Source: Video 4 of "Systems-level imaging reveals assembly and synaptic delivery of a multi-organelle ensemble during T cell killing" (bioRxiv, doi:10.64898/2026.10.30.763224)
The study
The authors image many organelles at once in primary mouse OT-I CTLs meeting EL4 target cells pulsed with OVA peptide, to follow how organelles are arranged during killing.

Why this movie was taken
It is the live, volumetric record of a CTL before and after it meets a target. Multispectral spinning disk confocal, deconvolved and spectrally unmixed. On-screen key: plasma membrane grey/white, ER orange, mitochondria red, lysosomes magenta (SiR lysosome dye), Golgi green, nucleus blue. The target, labelled in the first frame, is also blue there, though the supplement calls its membrane cyan. The clock is in seconds, -60 in the first frame and 480 in the last; time 0 is first contact with the target. A scale bar of a few µm is printed. Fluorescence comes first and surface-rendered segmentations later, so the clock may restart. The last frame shows fewer colours; whether it is the same cell is unsure.

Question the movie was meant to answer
Does the arrangement of the labelled organelles in the CTL change after it meets a target and, if so, how, where and when?

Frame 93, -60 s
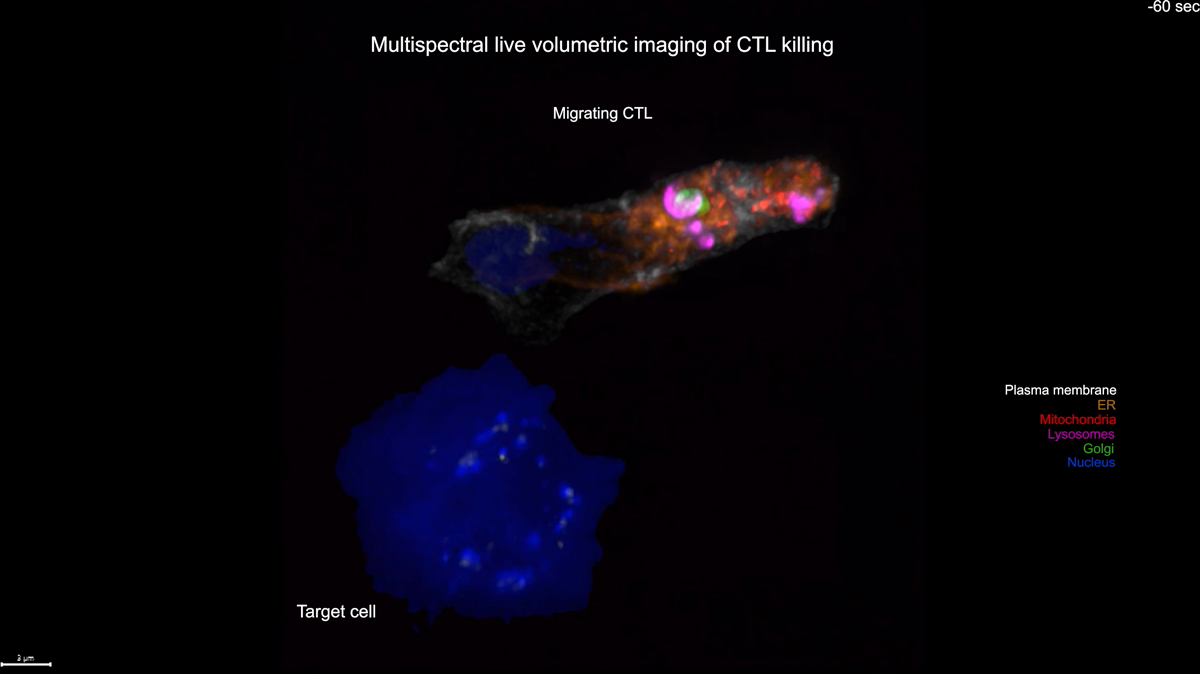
A cytotoxic T lymphocyte is still searching, and its organelles are arranged for crawling rather than killing. OT-I T cells carry a receptor for OVA peptide on MHC class I, which the EL4 target displays. From other work, receptor engagement builds an immune synapse: actin clears from its centre, the centrosome moves up to the membrane, and lysosome-related granules carrying perforin and granzymes follow along microtubules and fuse there. The movie tests whether the Golgi, ER, mitochondria and nucleus are also rearranged, and in what order.

One minute before contact, the CTL is elongated and polarised. Its nucleus lies in the broad end, just behind a thin, ruffled membrane sheet nearly free of labelled organelles, probably an actin-driven lamellipodium. The narrower end, probably the trailing uropod, holds most of the mitochondria and ER and a lysosome cluster near its tip. Larger lysosomes sit against the compact Golgi behind the nucleus, where the centrosome (unlabelled) probably lies. One membrane lobe extends toward the target, but a gap remains, so the killing machinery is held well back from the side likely to touch first. The target is spread and intact; its bright puncta are probably internalised membrane.

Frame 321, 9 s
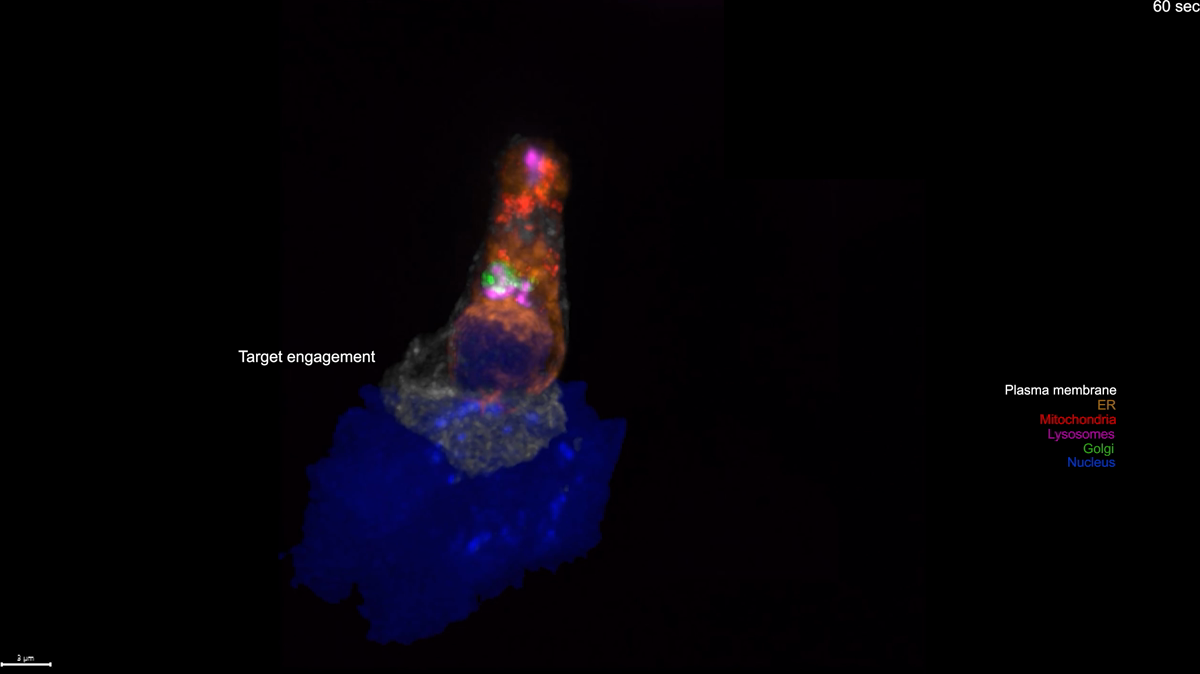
By its own clock, the CTL passes through first contact at 0 s and, one minute later, has anchored its front to the target, but its killing organelles have not yet reached the contact. At 0 s its organelle-poor front meets the target's edge as a narrow, ruffled band, with the long axis already pointing into the target. By 60 s a broad membrane sheet overlaps the target surface. Probably receptor and integrin (LFA-1) binding, with actin polymerisation, turned the crawling lamellipodium into this spread contact. Nothing between -60 and 0 s is shown, so the final approach is unseen.

Inside, the migratory order persists in both volumes: the nucleus sits just behind the contact, the Golgi and its lysosomes behind that, and most mitochondria and another lysosome cluster in the uropod. At 0 s the nucleus is already rounded and wrapped in ER, with only a thin ER rim ahead of it; at 60 s a small ER or mitochondrial patch enters the contact zone. The lysosomes beside the Golgi already lie on its nuclear side at 0 s, so that position is not a response to the first minute of signalling. Surface engagement therefore precedes large-scale organelle repolarisation here, and the nucleus still lies between the Golgi region and the synapse.

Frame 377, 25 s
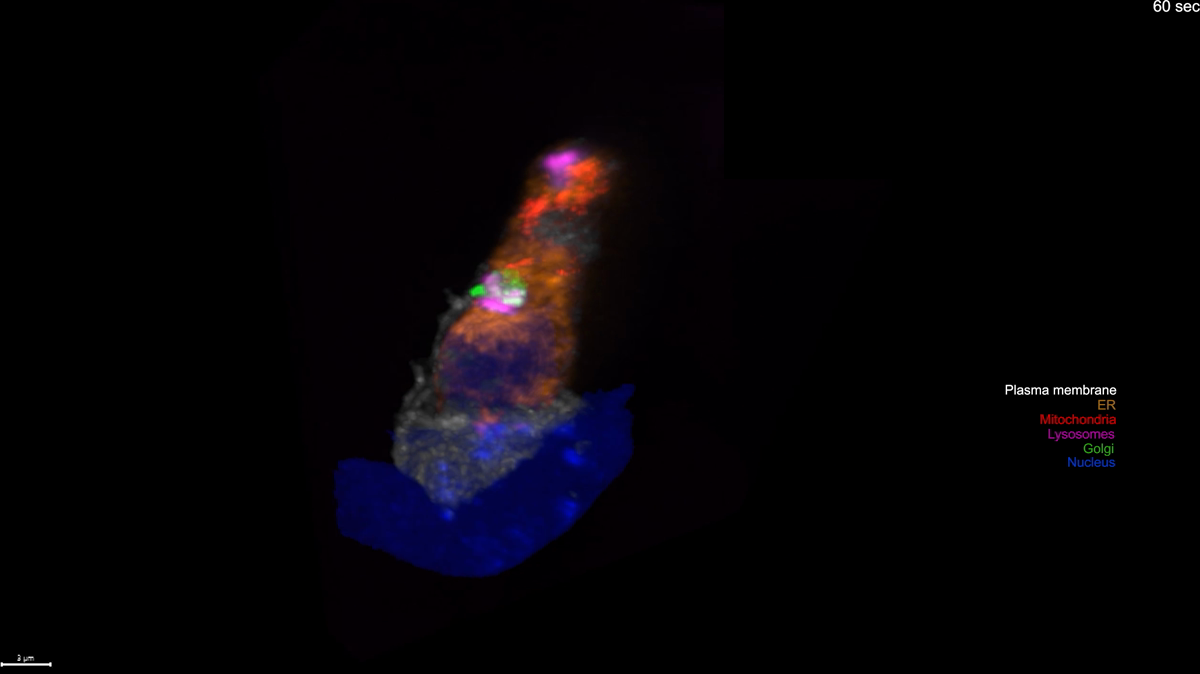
The CTL's state has not advanced: the clock stays at 60 s while the same volume is turned and the target is digitally cut away, so neither the tilt of the T cell nor the "shrinking" target is a response to attack.

The new angle does clarify how far the killing machinery still has to go. The Golgi and its lysosomes form one intermixed cluster behind the nucleus, close to one flank of the cell rather than on its central axis. If the centrosome sits there, as is likely, it could probably reach the synapse by passing around the nucleus. The contact sheet itself remains mostly membrane, with only a small ER or mitochondrial patch ahead of the nucleus, while the uropod keeps its mitochondria and lysosomes.

From this side, lysosomes also lie beside and behind parts of the Golgi, so their apparent order within the cluster depends on viewing angle and should not be read as movement toward the target.

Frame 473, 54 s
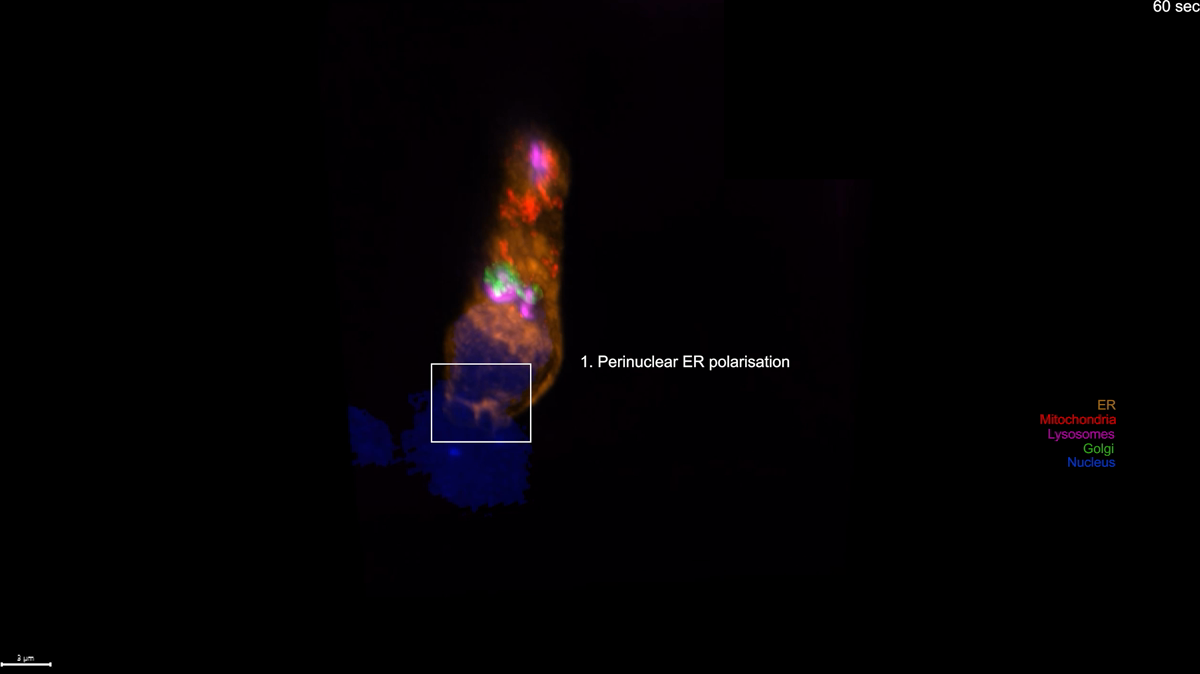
The CTL is still at 60 s; the volume is only turned and its plasma membrane signal switched off, so no organelle has moved. The new view shows that the ER is the first labelled organelle to reach toward the synapse. The patch ahead of the nucleus, which I had left as ER or mitochondria, now reads mainly as ER: short, irregular projections from the perinuclear ER enter the otherwise organelle-poor contact zone. The authors label this perinuclear ER polarisation.

Only a small part of the ER is involved. A thick ER cap remains behind the nucleus, and a strand runs along one flank toward the front, while the Golgi, its lysosomes and most mitochondria stay behind. Forward ER could help sustain calcium entry, since in other T cells STIM1 in the ER and the Orai1 channels it gates both gather at the synapse (PMC8583858), but neither is labelled here. At 0 s only a thin, smooth ER rim was visible ahead of the nucleus, so the projections probably formed in the first minute of contact, although membrane signal and a different angle could have hidden short ones then.

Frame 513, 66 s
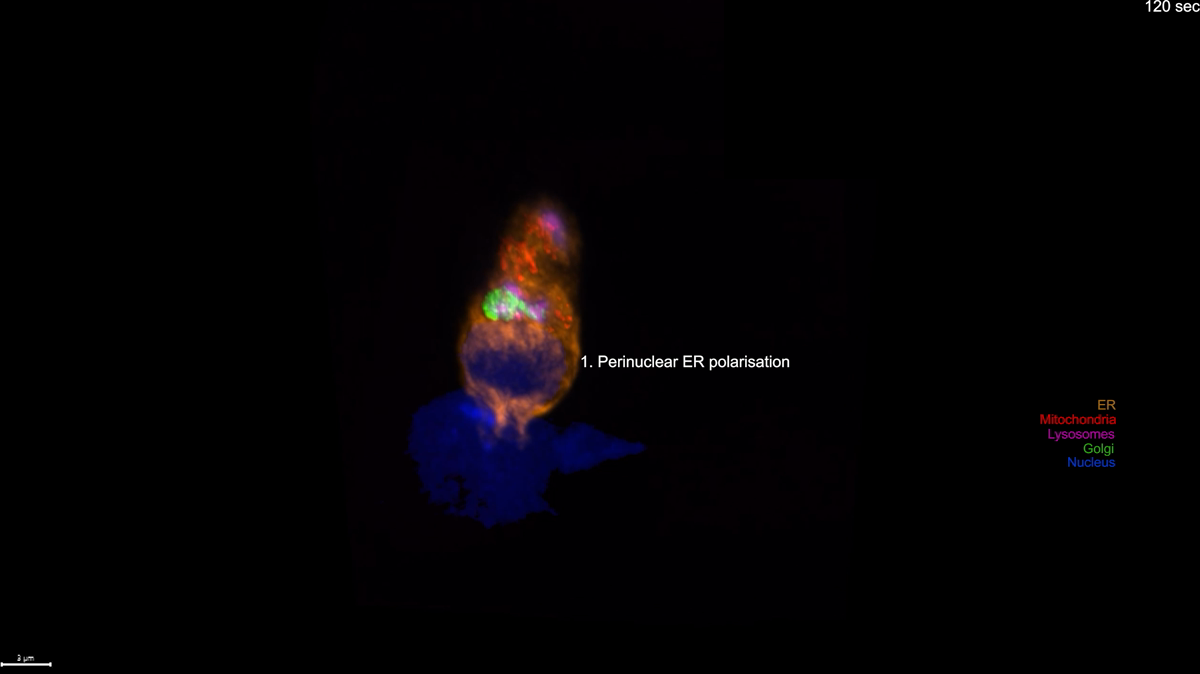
By 120 s the CTL is pushing its ER into the synapse while its killing organelles still wait behind the nucleus. The few short projections seen at 60 s have become a thicker ER mass, gathered at the nuclear front and ending in finger-like extensions that overlap the target. The ER now reaches well beyond the nuclear edge, which favours real extension or flow of ER over simple carriage with the nucleus. Microtubule-based transport or actin-driven flow could move it, but neither is labelled.

The cell also shortens, from about 17 to 14 µm in projection: the uropod, still holding mitochondria and lysosomes, lies closer to the nucleus. This probably reflects loss of the migratory shape, though a tilted view could contribute. The Golgi is still behind the nucleus, with lysosomes beside and behind it. In this cell, ER polarisation therefore comes before any Golgi or lysosome advance on the synapse. The target's changed outline may partly reflect the cut-away, so it is not evidence of damage.

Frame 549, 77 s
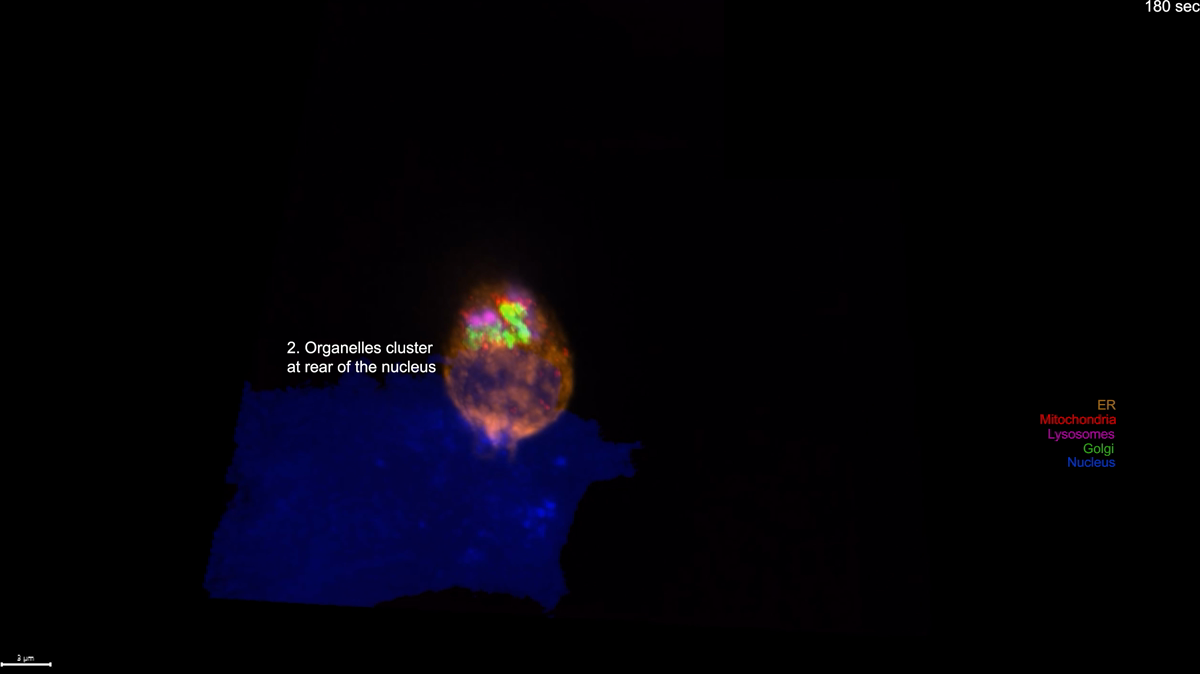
By 180 s the CTL has given up its migratory shape. The uropod has been drawn into a rounded cell body, and its organelles now lie in one compact cluster behind the nucleus. Lysosomes flank the Golgi, with mitochondria around them, a grouping the authors also label. The ER fingers still point into the target, so foreshortening alone is unlikely to explain the missing tail.

Receptor-triggered calcium probably stopped crawling, and actomyosin contraction probably retracted the uropod. That could carry its contents forward passively, but dynein may also be gathering lysosomes and Golgi around the centrosome, which is unlabelled. The Golgi has opened from a compact mass into a broader, bent ribbon, perhaps as it is pulled. Clustering would position the granules to move together, yet the nucleus still separates them from the synapse.

The ER projections look shorter than at 120 s, so their growth is not clearly continuing. The target's small outline at 120 s was entirely cut-away, since it reappeared while the clock stood still.

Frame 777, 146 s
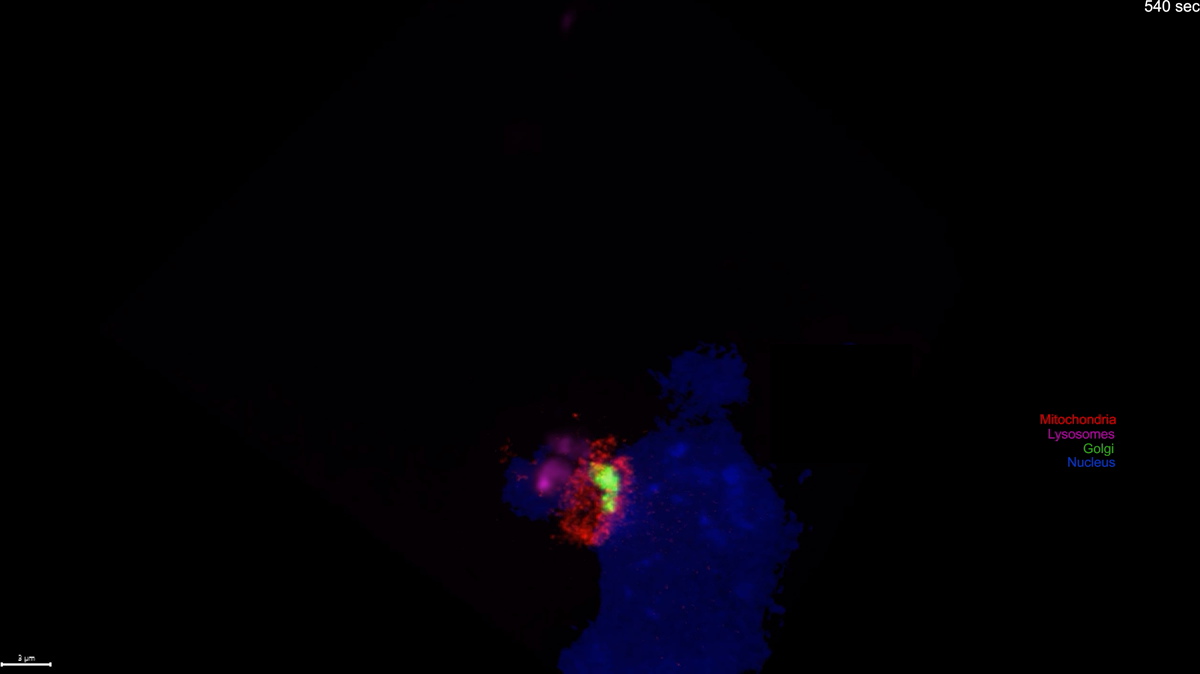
The CTL has reversed its internal order: the Golgi and many mitochondria now lie at the synapse, with the nucleus behind them. The Golgi is on the rear or flank of the nucleus at 180 s and still spreads across the nucleus at 240 s, but by 300 s it is compact and close to the target. The main shift therefore falls between 240 and 300 s: in projection the Golgi's mean distance from the target's visible edge drops from about 3.3 to 2 µm, although the view also turns. The order holds in later volumes to 540 s, but one unchanged picture is shown while the clock reads 360, 420 and 480 s, so these are not independent confirmations. Dense ER lies beside the Golgi there, then is switched off in the display, not lost.

The unlabelled centrosome probably docked, pulled by cortical dynein along microtubules, bringing the Golgi with it; in other CTLs that journey takes about 6 min on average (PMC4448150). Rotation of the nucleus could contribute. Mitochondria there could supply ATP and buffer calcium.

The authors call this ensemble movement, but lysosomes fit less clearly: only faint signal reaches the contact, while the brightest, diffuse patches stay over the nucleus, roughly 4 µm from the target at 300 s, perhaps lagging lysosomes or spectral bleed-through. Granule release and target death are not shown.

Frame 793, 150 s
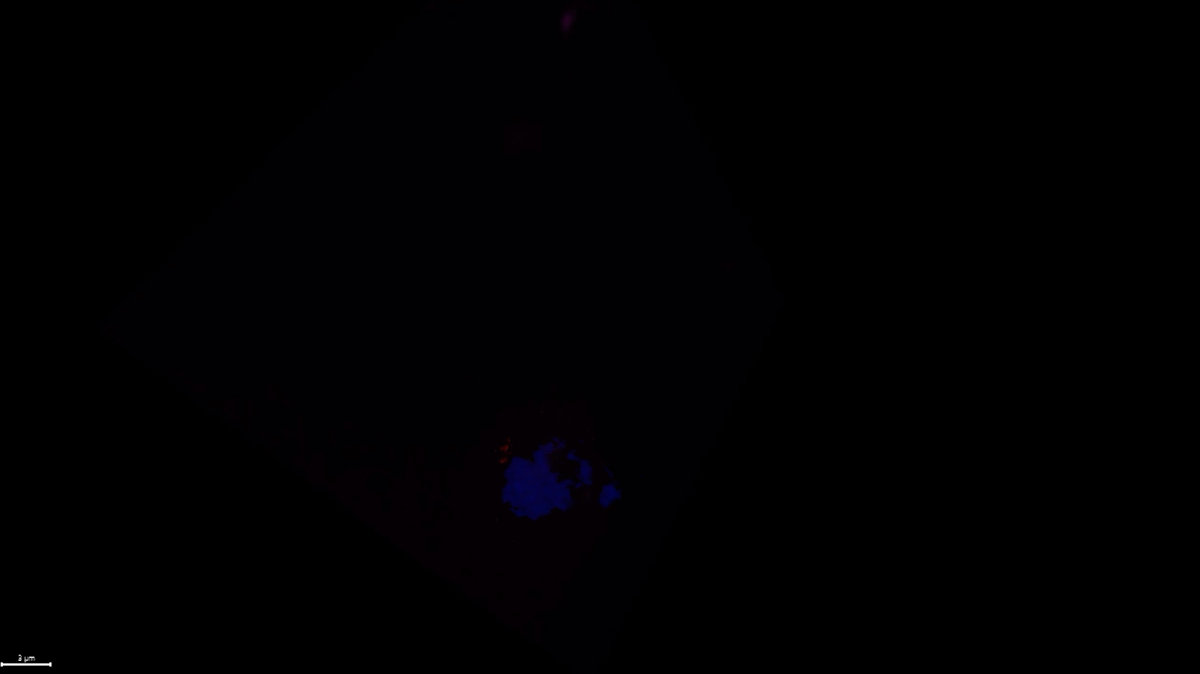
The CTL stays in its polarised state at 540 s: a digital cut advances obliquely through this one volume, so the disappearing target and organelles are neither killing nor organelle loss. The cut shows how the synaptic organelles are packed. As it passes through the Golgi, only a small remnant is left in a gap among the mitochondria, which still flank it along the contact. The Golgi therefore sits in a mitochondrial pocket rather than merely overlapping them in projection. Close packing could come from shared microtubule tracks around the docked centrosome, which is unlabelled.

Deeper still, nearly all mitochondria are removed while part of the nucleus remains, with a few mitochondria at its rear flank. The bright lysosome patches also vanish before this nuclear material, so they probably lie beside the nucleus rather than within it. That makes the nuclear bleed-through I suggested less likely, though out-of-focus lysosome signal remains possible. Small fragments ahead of the nucleus could be nuclear lobes or target, since both share a display label.

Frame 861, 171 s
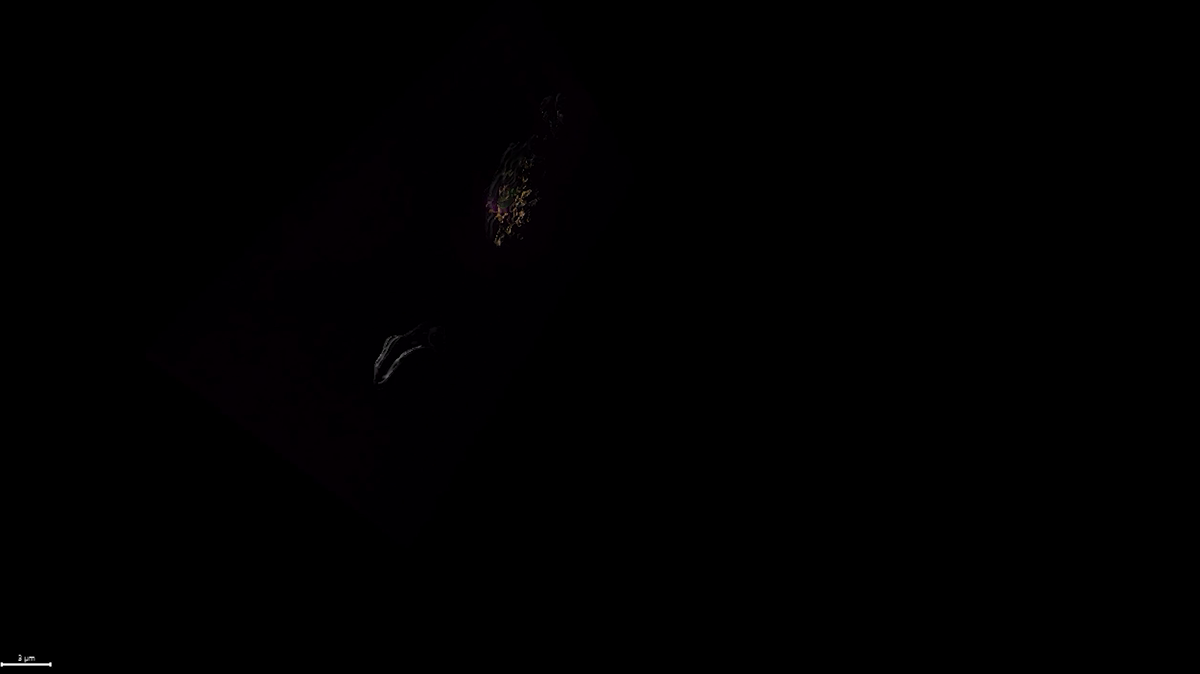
This interval does not show what the CTL did next, because the 540 s volume is cut away completely and a new surface rendering starts to sweep in, with no readable clock. The missing nucleus and intact target are therefore not evidence of cell death or killing.

What remains is probably a shallow cut through the cell, possibly from an earlier or restarted volume. One membrane-bound region is rich in organelles: loops of ER enclose a little Golgi, with lysosome signal along one flank. A separate, slender membrane fold has almost no labelled organelles. If both belong to one CTL, this would fit an organelle-rich cell body behind an organelle-poor protrusion, as before contact, where cortical actin probably keeps larger organelles out. The fold could equally belong to the target. With no visible contact site, this view neither supports nor weakens the polarisation sequence already seen.

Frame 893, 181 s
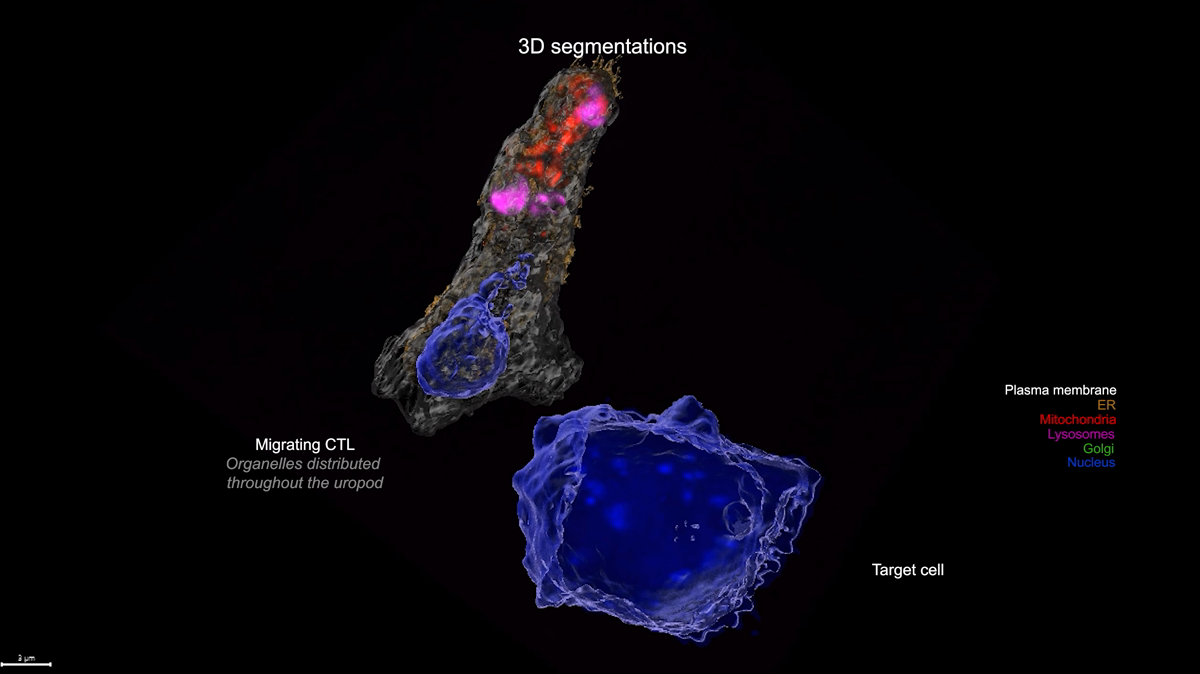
The CTL is back in its searching state: this rendering rebuilds a pre-contact volume, apparently the one at -60 s, so the "growing" cells are a digital reveal. It firms up the baseline. A gap still separates the T cell from its intact target. The nucleus lies in the broad front, behind membrane lobes nearly free of organelles, while mitochondria fill the uropod between two lysosome groups, one at its tip and one midway to the nucleus. The authors likewise describe organelles spread through the uropod.

The Golgi is hidden in the completed view, but the shallow slice at 171 s showed a trace of it beside the place where the midway lysosomes now appear. The Golgi and this lysosome group therefore lie together before contact, as in fluorescence, and the organelle-poor fold in that slice matches the CTL's front.

The nucleus trails a thin, irregular extension rearward, perhaps a lobe drawn out by crawling forces, though segmentation of weak signal could produce it. The target's puncta appear inside its shell, supporting internalised membrane.

